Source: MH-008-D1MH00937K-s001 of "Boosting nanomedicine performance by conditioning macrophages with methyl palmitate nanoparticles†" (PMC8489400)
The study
The authors make roughly 200 nm particles from methyl palmitate and albumin or serum, give them to primary rat bone-marrow-derived monocytes/macrophages (BMDM) and to mice, and test how this affects the handling of other particles by phagocytes.

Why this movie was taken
It belongs to the time-lapse experiment comparing untreated BMDM with BMDM given MPN (0.25 mM methyl palmitate), added 8 h after seeding. The file has no descriptive caption and no label in the frames, so whether this is the untreated or the MPN-treated field is unsure. Single-panel, label-free bright-field, grey scale, 20x objective; no fluorescent marker. The methods state 0.2 frames per min (one frame every 5 min) for 16 h; this file has 168 frames, which at that rate would be about 14 h, so exact timing is unsure. No clock or scale bar is visible in the frames.

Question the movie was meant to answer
How do the cells' outlines, shape and position behave over the hours of the recording, in this one condition?

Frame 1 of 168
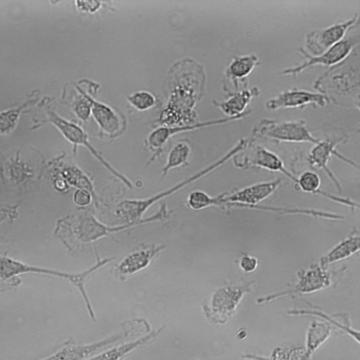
These are bone-marrow-derived rat monocytes and macrophages, phagocytes that crawl by pushing out thin, actin-driven sheets (lamellipodia and ruffles) at the front while myosin contraction and release of integrin adhesions bring in the rear. The same cortical actin machinery lets macrophages wrap and engulf particles, so outline and motion are a rough readout of the system that methyl palmitate nanoparticles might alter. The recording follows one condition, treated or untreated is not stated, and particles of about 200 nm could not be reliably identified here.

The cells are already attached and mixed in shape, as expected of a primary culture with differing degrees of adhesion and maturation. Many are polarised: a fan-like, ruffled edge at one end and a long, thin process at the other, probably a tail whose adhesions have not yet let go, although a still frame cannot show direction. One cell's process forks, suggesting separate anchor points. Small compact round cells are weakly spread, or possibly rounding for division or death. One large macrophage spreads a thin, clear lamella beside a body packed with refractile granules, probably phagosomes, vacuoles or lipid droplets, which bright-field contrast cannot distinguish. Several cells touch, but contact alone does not show engulfment.

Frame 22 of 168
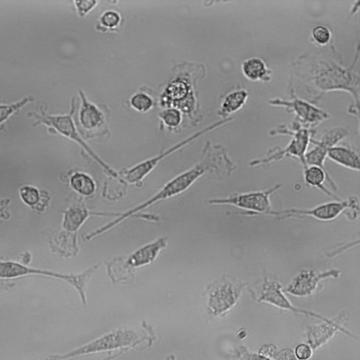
The macrophages are migrating actively, and several turn out to have long processes that act as tracks or future fronts. I earlier read these as probable tails, which needs correcting. The long central cell's body travels up its process, then opens a ruffled lamella at the far end while a new tail trails behind, so it has reversed polarity. This probably means actin assembly took over at one end while myosin pulled the body along.

A compact round cell beside a granular spindle cell spread out and slid along its own process to the far end, where it now ruffles, so for this cell rounding was not death. Conversely, a spindle cell near the upper edge became round. The forked cell stayed put, its branches shortening.

The granule-filled macrophage drew in its lamella, then spread again. A large round inclusion came into view among its granules within a few frames, and at times bulges from its margin. No neighbouring cell vanished as it appeared, so a vacuole or an earlier meal is likelier than fresh uptake. A smaller cell moved up and rounded against it, which shows contact, not uptake. If frames are 5 min apart, this took about 1.75 h.

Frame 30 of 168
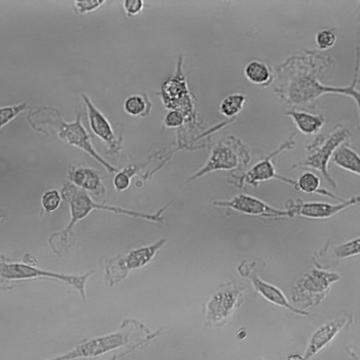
The macrophages alternate between stretched and spread forms as rear adhesions let go. The long central cell keeps crawling the way it reversed, still anchored by its tail, then broadens abruptly into a fan late in the interval as most of the tail retracts. Release probably lowered tension and returned membrane and cortex to the ruffling front. Its neighbour, which had crawled away from the granule-filled macrophage trailing a long process, pushes on past the adjacent cell's tip, then stops, rounds and turns back, with thin ruffled membrane now along its old path. Polarity is therefore easily flipped, perhaps by contact, although the cause cannot be seen.

The branched cell on the right swaps several thin projections for one lamella and moves toward the fan-shaped cell. The large flat macrophage shifts its body into its expanding lamella.

The granule-filled macrophage narrows and reaches out a thin lamella on its lower side; the round cell against it keeps its outline, so uptake still is not shown. Several compact cells stay round and barely travel.

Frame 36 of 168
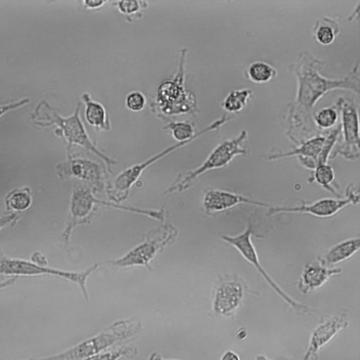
The macrophages keep switching fronts within about half an hour (if frames are 5 min apart). The cell that had turned back first crawls up its old path, drawing out a long process, then its body retreats and a ruffled lamella opens at the opposite end. The spindle cell below also moves its lamella from one end to the other, here without an obvious partner at either, so contact is not the only trigger. Fronts and rears probably compete for actin assembly and myosin tension, with neither settled.

The round cell against the granule-filled macrophage lets go, moves off and ruffles, which argues against uptake of this cell. The macrophage itself withdraws its lower lamella.

The branched cell turns away from the fan-shaped cell, which narrows to a spindle, and joins a crowd on its other side. There a tapered cell has rounded up and the large flat macrophage extends lamella up to it, but the round outline persists, so engulfment is not shown.

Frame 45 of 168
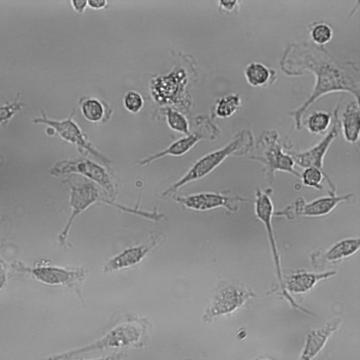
The macrophages are turning stretched shapes back into directed movement as one end wins and the other lets go. The cell that had reversed before does so again: its body moves into its long process, the rear detaches and the whole cell shortens within a few frames, then a ruffled fan opens at the new front beside the granule-filled macrophage. Rear release probably frees membrane and lowers tension for actin-driven spreading. The spindle cell beside it first ruffles at its lower end, then narrows there and fans out at the other.

In the crowd, a thin process widens into a lamella before a granular body follows it out, trailing a tail, so here protrusion precedes body movement. The three-pointed cell below advances while its long tail stays anchored.

The large flat macrophage withdraws from the round cell and spreads on its opposite side, leaving that cell intact, which weakens the case for uptake. The granule-filled macrophage spreads a new lamella; its round inclusion is no longer distinct, through rearrangement or focus. The small cell is against it again, still separate.

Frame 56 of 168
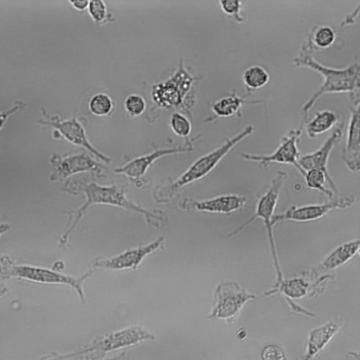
The macrophages are still contesting which end leads, and a spread lamella does not guarantee travel. The repeatedly reversing cell gives up its fan beside the granule-filled macrophage, broadens, then opens a lamella at the opposite end and crawls back, leaving a long process behind. The long central cell draws in its upper lamella, rebuilds it midway, then loses it again as its lower end fans out. Probably each protrusion needs firm adhesion to hold against cortical tension.

In the crowd, a triangular cell throws out a brief lamella that collapses to a thin process. The tailed cell below adds a side branch and a new upper protrusion while its tail stays anchored. The large flat macrophage shrinks to narrow arms with concave edges, consistent with contraction between adhesions.

The dark granular compact cell sprouts fine processes, whereas another compact cell loses its lamella and rounds. In the granule-filled macrophage the large round inclusion is distinct again, so its earlier fading did not mean digestion; the adjacent small cell remains separate.

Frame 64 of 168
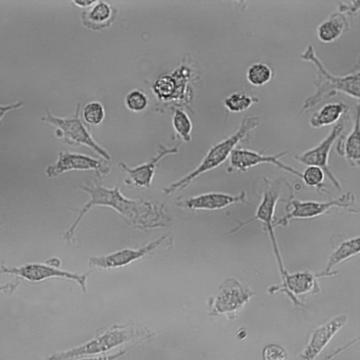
The macrophages show that a thin process can be a standing site for a new front. In the crowd, the triangular cell whose lamella had collapsed reopens the tip of that same process into a broad ruffled sheet, and only then does its granular body follow. It stops against the long central cell, its lamella shrinking, while its stretched rear still reaches the round cell. Loss of protrusion at contact would fit contact inhibition, but a tethering rear could also halt it.

The long central cell had already lost its lower fan and opened a lamella at its upper end, before its neighbour arrived, so contact did not start this reversal. The repeatedly reversing cell shortens, nearly rounds while keeping one process, then spreads again with several arms. Below it, a flat, armed cell pours its body into an enlarging lamella.

A compact round cell briefly becomes angular, then rounds again, so its rounding is not fixed. The granule-filled macrophage keeps its ringed inclusion; the adjacent small cell tapers but stays separate.

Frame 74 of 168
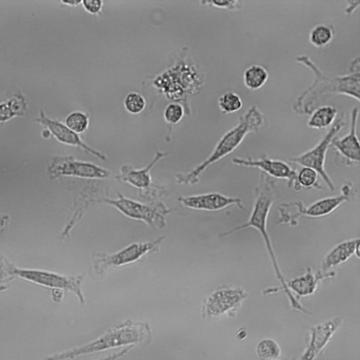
The macrophages keep reusing old attachments as routes back. The triangular cell that had stopped against the long central cell draws in its remaining front, briefly ruffles sideways, then moves its body along its stretched rear to the round cell, leaving a thin process pointing the way it came. Its tether was therefore a usable path as well as a possible brake, though contact may still have triggered the turn. The round cell stays intact.

The flat, armed cell first pushes its lamella out between its neighbours, then loses much of it and narrows, while thin membrane reopens around its old rear arm. Both ends are probably competing for actin assembly again. The three-pointed cell's upper front collapses to a spike, then fans out once more, its tail still anchored.

The small cell beneath the granule-filled macrophage rounds up and leaves a fine strand, consistent with lost adhesion. The macrophage's ringed inclusion fades among spreading granules, but it has faded and returned before, so digestion is not shown.

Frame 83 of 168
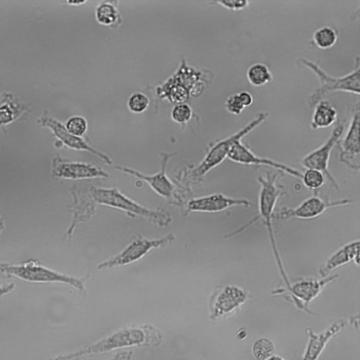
The macrophages again show that a front can win quickly yet stall on meeting a neighbour. The triangular cell reopens a ruffled lamella on the process it had left behind, and its body follows within a few frames back to the long central cell. There the lamella disappears and the cell stays pressed against it. A second stop at the same partner strengthens contact inhibition as an explanation, but its rear is again stretched to the round cell, so tethering remains possible.

The cell below that round cell swaps its lamella for a broad protrusion reaching up to it, then withdraws; the round cell remains intact. The flat, armed cell's body shifts toward its old rear arm, so that end is now winning.

The dark granular compact cell gains a smooth, rounded bulge that lasts several frames. If frames are 5 min apart, this outlasts typical motility blebs, so it may be dying; unequal division is less likely but not excluded. The granule-filled macrophage's ringed inclusion is distinct again.

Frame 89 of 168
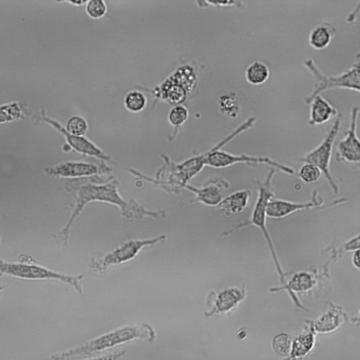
The dark granular compact cell has probably lysed. Its smooth bulge persists until, between the last two frames, it vanishes and leaves a paler cluster of granules with no clear outline. Sudden loss of the bulge and of contrast fits membrane rupture late in death, and makes unequal division unlikely; how it died cannot be seen, and no neighbour is visibly engulfing the remains.

The long central cell again switches front. Its body moves into the lower end, the upper process thins to a tail, and a ruffled lamella then opens below, reaching the rear of the many-armed cell. That cell meanwhile advances its lamella to a shortening spindle cell, loses it at the contact and ruffles on its free side, as contact inhibition would predict.

The triangular cell stays pressed against the long central cell, while its rear tip ends short of the round cell, so it is not held through that cell, though the tip may still adhere to the substrate. The flat, armed cell broadens around its old rear arm.

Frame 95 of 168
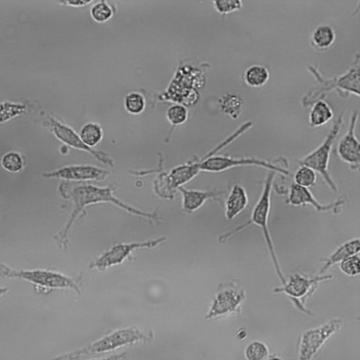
The many-armed macrophage now behaves as contact inhibition predicts. It touches the shortened spindle cell again, then pulls away as its ruffled lamella switches to the opposite side, leaving a gap while the spindle cell stays compact. Local loss of actin protrusion at the contact would explain this, although both cells were also contracting. Its thin rear arms stay anchored beyond the long central cell's lower end.

Contact does not always repel. The cell below the round cell leaves the three-pointed cell's side along its own process, shortens abruptly and ruffles, then presses up against the round cell, which stays intact. The long central cell's lower fan shrinks, then it reopens a rounded lamella there, so it rebuilds the same front instead of reversing; its upper tail holds. The flat, armed cell thins its arm toward that cell and ruffles on the far side.

The lysed cell's granules remain in place, paler and uncleared, with no phagocyte reaching them. The granule-filled macrophage and its small neighbour remain separate.

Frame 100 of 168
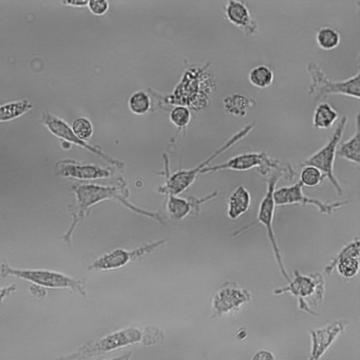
The triangular macrophage leaves the long central cell by reversing a third time along its stretched rear process. Ruffled membrane first appears on the process, well ahead of the body; the granular body then slides out toward it, leaving a thin strand back to its former partner. Actin protrusion on the free side thus precedes body movement, and leaving after contact again fits contact inhibition.

The long central cell first enlarges its lower fan beside the many-armed cell, then loses it as that cell shifts into the same space. Mutual contact may suppress the fan, but this cell has also lost fronts without contact, so internal tension remains possible.

Contact elsewhere does not repel: the cell below the round cell spreads a lamella against the three-pointed cell's flank while still touching the round cell, which stays intact.

The granule-filled macrophage flattens a granular margin and its inclusion again becomes indistinct. The lysed cell's granules shift slightly but remain uncleared.

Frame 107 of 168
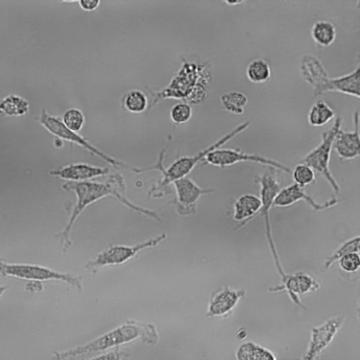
The triangular macrophage reverses a fourth time and is now shuttling between the long central cell and the crowd. Its front collapses to a strand near the round cell, ruffled membrane then opens on the rear process, and the body follows until it presses against the long central cell again, losing its blunt lamella there. This supports local, short-lived loss of protrusion at contact, with no lasting avoidance of that partner. The whole trip takes about 35 min if frames are 5 min apart, and the strand left toward the round cell may serve as the next route.

The many-armed cell opens a lamella on the side away from the long central cell, whose lower end regains a small ruffle. Old rear arms, probably the many-armed cell's own, still fork out past that end to the tip of a neighbouring spindle cell. Across the field the macrophages have slowed: bodies now shift less than half as far per frame as in the first two hours.

The granule-filled macrophage's inclusion is distinct again. Its small neighbour now sits apart from it, which weakens the case for uptake. The lysed remains become more compact but stay uncleared.

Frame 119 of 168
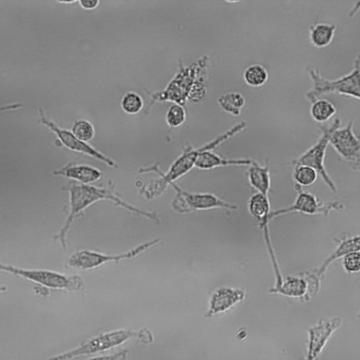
The triangular macrophage stops shuttling: it stays against the long central cell for the whole interval, about an hour if frames are 5 min apart, so contact does not reliably trigger reversal. It even pushes a brief ruffled loop across that partner's process before withdrawing it, so contact does not always suppress protrusion. Its rear process shortens and ends at the tailed cell's upper tip, which may now hold it.

The many-armed cell first spreads away from the long central cell, narrows, then reopens a rounded lamella back toward it, keeping a thin link past that cell's lower end. The long central cell first ruffles along its upper process, then rebuilds a lower fan beside that lamella. These side-by-side fronts weaken my suggestion that the two cells suppress each other, leaving internal tension more likely.

The compact granular cell, formerly the granular spindle, moves onto the tailed cell's rear, with its outline intact. The granule-filled macrophage narrows; its small neighbour touches it again but stays separate. The lysed remains are uncleared.

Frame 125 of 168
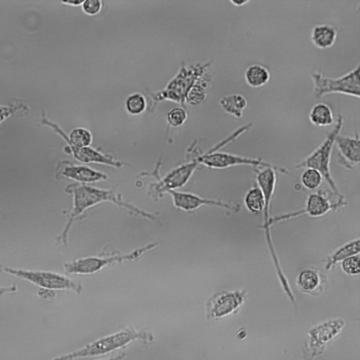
The triangular macrophage stretches toward the crowd again after its longest stop, so its rear process remains a usable route. The process first extends past the tailed cell's upper tip. This corrects my suggestion that the tip was holding it. Ruffled membrane then opens along the process, and the granular body lengthens into it, but it still touches its partner and has not left.

The cell at the far end of the tailed cell's tail loses its lamella, rounds up within a frame or two and separates. The tail stays stretched, so its anchor is probably its own adhesion to the substrate. The compact granular cell shifts to the tailed cell's side, still intact.

The long central cell's lower fan shrinks as the many-armed cell's adjoining lamella also collapses, then flickers back as small ruffles while that cell stays narrow. The thin forked process beside the fan is the many-armed cell's old rear arm. Mutual suppression is possible again, but coincident contraction would look the same. The granule-filled macrophage's small neighbour stays separate, and the lysed remains are uncleared.

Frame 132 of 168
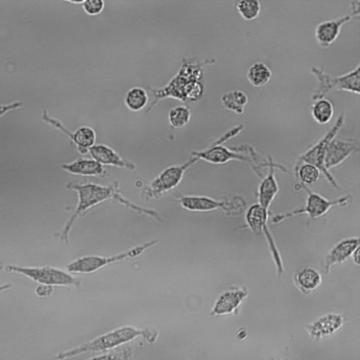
The tailed macrophage is drawing in its rear anchor. Its tail shortens, first abruptly and then gradually, while the upper end drops its blunt front and sprouts thin spikes; some rear adhesions are probably failing under myosin tension. The compact granular cell moves down its side onto the tail, still intact, while the right-hand neighbour's arm withdraws from that tail.

The many-armed cell crawls away from the long central cell behind a ruffled front, and its old forked rear arms retract until the trailing link is lost. The long central cell opens a broad lower fan while that link still holds, then loses it as the link goes. That is the opposite of what release from contact would predict, so the neighbour is probably not what restrains this front.

The triangular cell's body shortens back and stays against its partner's process, although its own rear process ruffles again. A round cell near the upper edge polarises late, sending out a process. The granule-filled macrophage contracts around its ringed inclusion, now more refractile; its small neighbour remains separate, and the lysed remains are uncleared.

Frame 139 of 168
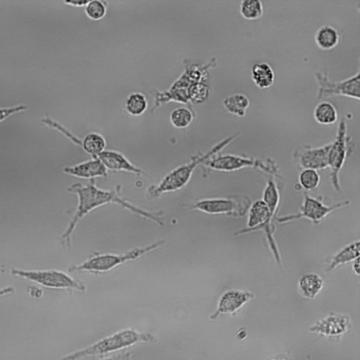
A second round macrophage is probably starting to die, this one beside the lysed remains. Its outline turns angular, small rounded blebs bud from it, then the blebs disappear and the body is left darker and coarsely granular. Actomyosin contraction of a failing cortex and condensing contents would fit apoptosis, but without a death marker a reversible blebbing phase is possible.

The many-armed cell, now a spindle, flips its front twice in about 35 min (if frames are 5 min apart): its ruffled lamella collapses, another opens at the opposite end, then the first end wins again. No neighbour touches the fronts as they switch, which favours internal competition for actin.

The triangular cell's body slides off the long central cell's process, paying out a thin strand, then draws back almost to it within about half an hour. Beside the intact round cell, a flat macrophage that entered from the edge of the field and a tapered, spindle-like partner rearrange, with a broad lamella above the round cell; whether they crossed or exchanged shapes is unclear. The late-polarising upper cell loses its process and rounds again.

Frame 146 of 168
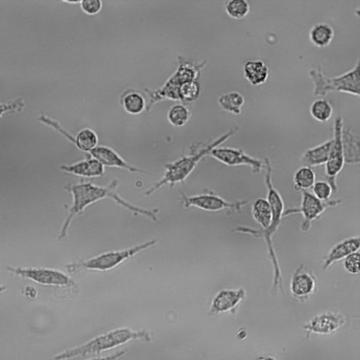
The macrophages keep opening lamellae that they fail to hold. The many-armed cell drops its front beside the tailed cell, extends a process at the opposite end and opens a ruffled fan there. The body barely follows before the fan collapses, leaving thin processes at both ends. Actin-driven spreading probably loses to membrane tension when new adhesions do not mature.

The triangular cell, back against the long central cell's process, likewise spreads a ruffled loop toward the tailed cell, then withdraws it. The tailed cell's tail lengthens once more, so its earlier shortening was no final release.

A broad thin sheet appears beyond the spindle beside the newly arrived flat macrophage; its owner is unclear. A small round cell appears abruptly beside the intact round cell, which does not shrink, favouring arrival from the medium over division.

The blebbed cell stays dark, angular and granular, which strengthens the case for death. The lysed remains are uncleared.

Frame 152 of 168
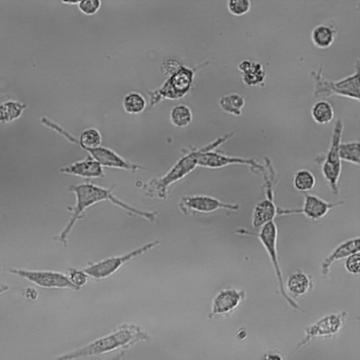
The tailed macrophage now turns its old tail into its route. Its body slides past the compact granular cell and down the tail, whose tip extends further, while ruffled membrane persists on the process left behind. The long anchor was therefore a potential front as well as a brake.

The newly arrived flat macrophage shows whose the thin sheet was: its body passes across the spindle cell into it and the far side empties, so that spreading sheet led and they probably crossed. The long central cell opens a lower lamella while still touching the triangular cell.

The small round newcomer appears to leave the crowd and cross most of the field in jumps of several cell diameters per frame, then lodges between the facing tips of two spindle macrophages. If it is one cell, it is drifting, barely attached, which supports arrival from the medium.

The blebbed cell breaks into dark lobes, consistent with apoptotic fragmentation. The granule-filled macrophage contracts around its ringed inclusion, now central instead of marginal, with a foamy bulge; fresh uptake is not shown. The lysed remains stay uncleared.

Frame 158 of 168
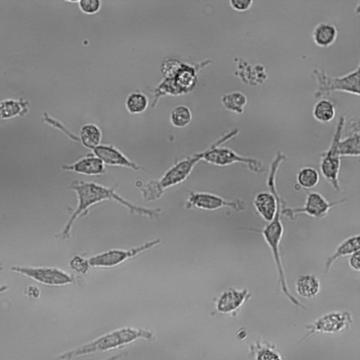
The blebbed macrophage has now probably lysed. Its dark lobes hold until they pale between two successive frames, then loosen into a cluster of granules with no clear outline. Fragmentation followed by membrane rupture fits apoptosis ending in secondary necrosis, as expected when no phagocyte reaches a dying cell, and none does here; the older remains are also uncleared.

The drifting round cell stays lodged at the tips of the two spindle macrophages for the whole interval. It keeps changing shape and shifting between them, but neither engulfs it.

The long central cell draws its body down and away from the triangular cell, leaving a thinned link to its upper process, and then reopens its lower lamella. The triangular cell shortens its rear process, opening a gap from the tailed cell. The tailed cell loses most of the ruffle on its upper process, which narrows and straightens, while its lower tip stays put, so its move down the tail has stalled. The compact granular cell shifts to its side, intact.

The many-armed cell opens and loses small terminal ruffles, probably for lack of firm adhesion. The granule-filled macrophage keeps its inclusion and foamy bulge.

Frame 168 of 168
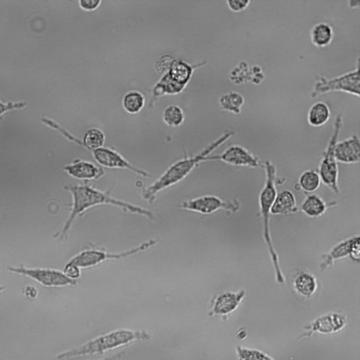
The tailed macrophage reverses again, so its move down the tail did not merely stall. Its upper process first touches the triangular cell's rear process, then opens into a very thin ruffled sheet. The body slides up behind it, the lower tip draws in, and the sheet collapses. Because the sheet opened after contact, touching does not always suppress actin protrusion, although its later loss could still be contact-related.

The triangular cell moves its body late along its rear process, keeping only a thin link to the long central cell. That cell loses its lower lamella and narrows to a spindle. The compact granular cell crosses the tailed cell and flattens on its far side, so it was not engulfed; the right-hand neighbour retracts its arm.

The granule-filled macrophage keeps its inclusion, and both sets of remains stay uncleared. The drifted round cell still sits between two spindles, and a small granular clump that lay against the forked cell for hours is also not taken up. Over the whole recording, polarity is frequently rebuilt but rarely sustained, bodies slow to less than half their early step, and engulfment is never clearly shown. With the treatment unknown, none of this can be attributed to the nanoparticles.

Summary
Macrophages move by coupling actin-driven protrusion to adhesion, myosin contraction and rear release. Here polarity was rebuilt often but rarely sustained, and the whole field slowed. Times assume 5 min per frame. By 1.75 h (frame 22) cells were sliding along their own processes and reversing. From 2 to 5 h (frames 30–56) fronts could switch within half an hour, and many lamellae collapsed, probably when adhesions failed to hold against cortical tension. From about 5 to 9 h (frames 64–107) the triangular cell shuttled between the long central cell and the crowd, often reopening a front on its stretched rear process before its body followed. It then paused for over an hour. Typical body displacement per frame fell to less than half its early value by about 8 h (frame 97) and stayed low. Two compact cells probably lysed, near 7.3 h (frame 89) and 12.8 h (frame 155), and their remains stayed uncleared. By 14 h (frame 168) many cells lay close to their frame 95 positions, although the tailed cell was still reversing. Engulfment was never clearly shown.

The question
The movie answers the descriptive question clearly for most cells in this field. Outlines alternate between spread fans, stretched spindles and compact rounds (frames 1, 30, 56), and bodies shift between opposite ends of existing processes (frames 22, 83, 100, 107), so much movement is back-and-forth. Movement declines: the median body step fell from about 4 to 1.8 pixels per frame (a compact round cell is about 20 pixels across), and the overlap of cell footprints half an hour apart rose from about 0.47 to 0.72. The total area covered by cells hardly changed, so slowing did not come with a general loss of spreading. Maturation, firmer adhesion, light stress, medium ageing or treatment could each explain it. The companion field in file s002, whose treatment is also not stated here, did not slow by the same measures, so slowing is not inevitable in this assay. One field of each kind cannot show whether nanoparticles are responsible. Crowding makes some identities uncertain, and exact speeds need a confirmed time and scale.

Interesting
1. Old processes become new fronts. Ruffles opened on rear processes before bodies moved (frames 64, 100, 107), so retained adhesions or local actin regulators may store a route. I am confident of the sequence, unsure of the cause. Test: image F-actin, paxillin and Rac activity, and sever processes by laser.

2. Cell remains and other targets persist among phagocytes. The first cluster lasted over 6 h and no macrophage visibly reached it (frames 89–168), so limited travel or poor attraction may explain that case. Yet a granular clump lay at the edge of the forked cell for hours (from about frame 21), and a drifting round cell lodged between two spindles (frames 152–168), without uptake, so weak recognition or engulfment is also possible. In mouse bone-marrow macrophages free palmitate raises RhoA and ROCK1 activity and impairs clearance of apoptotic cells (PMC9657837); whether the methyl ester particles do so is not shown here. I am fairly sure of the persistence, unsure of the reason. Test: add labelled apoptotic cells at varied distances, use annexin V and a membrane-impermeant DNA dye, and compare with and without nanoparticles and a ROCK inhibitor.

3. Contact has mixed effects. Some fronts collapsed at neighbours (frames 83, 95), while others opened while touching (frames 119, 127, 168). Response may depend on cell state or tension; I have low confidence, since fronts also collapsed without contact. Test: score many collisions against matched free cells, with and without low-dose myosin inhibition.

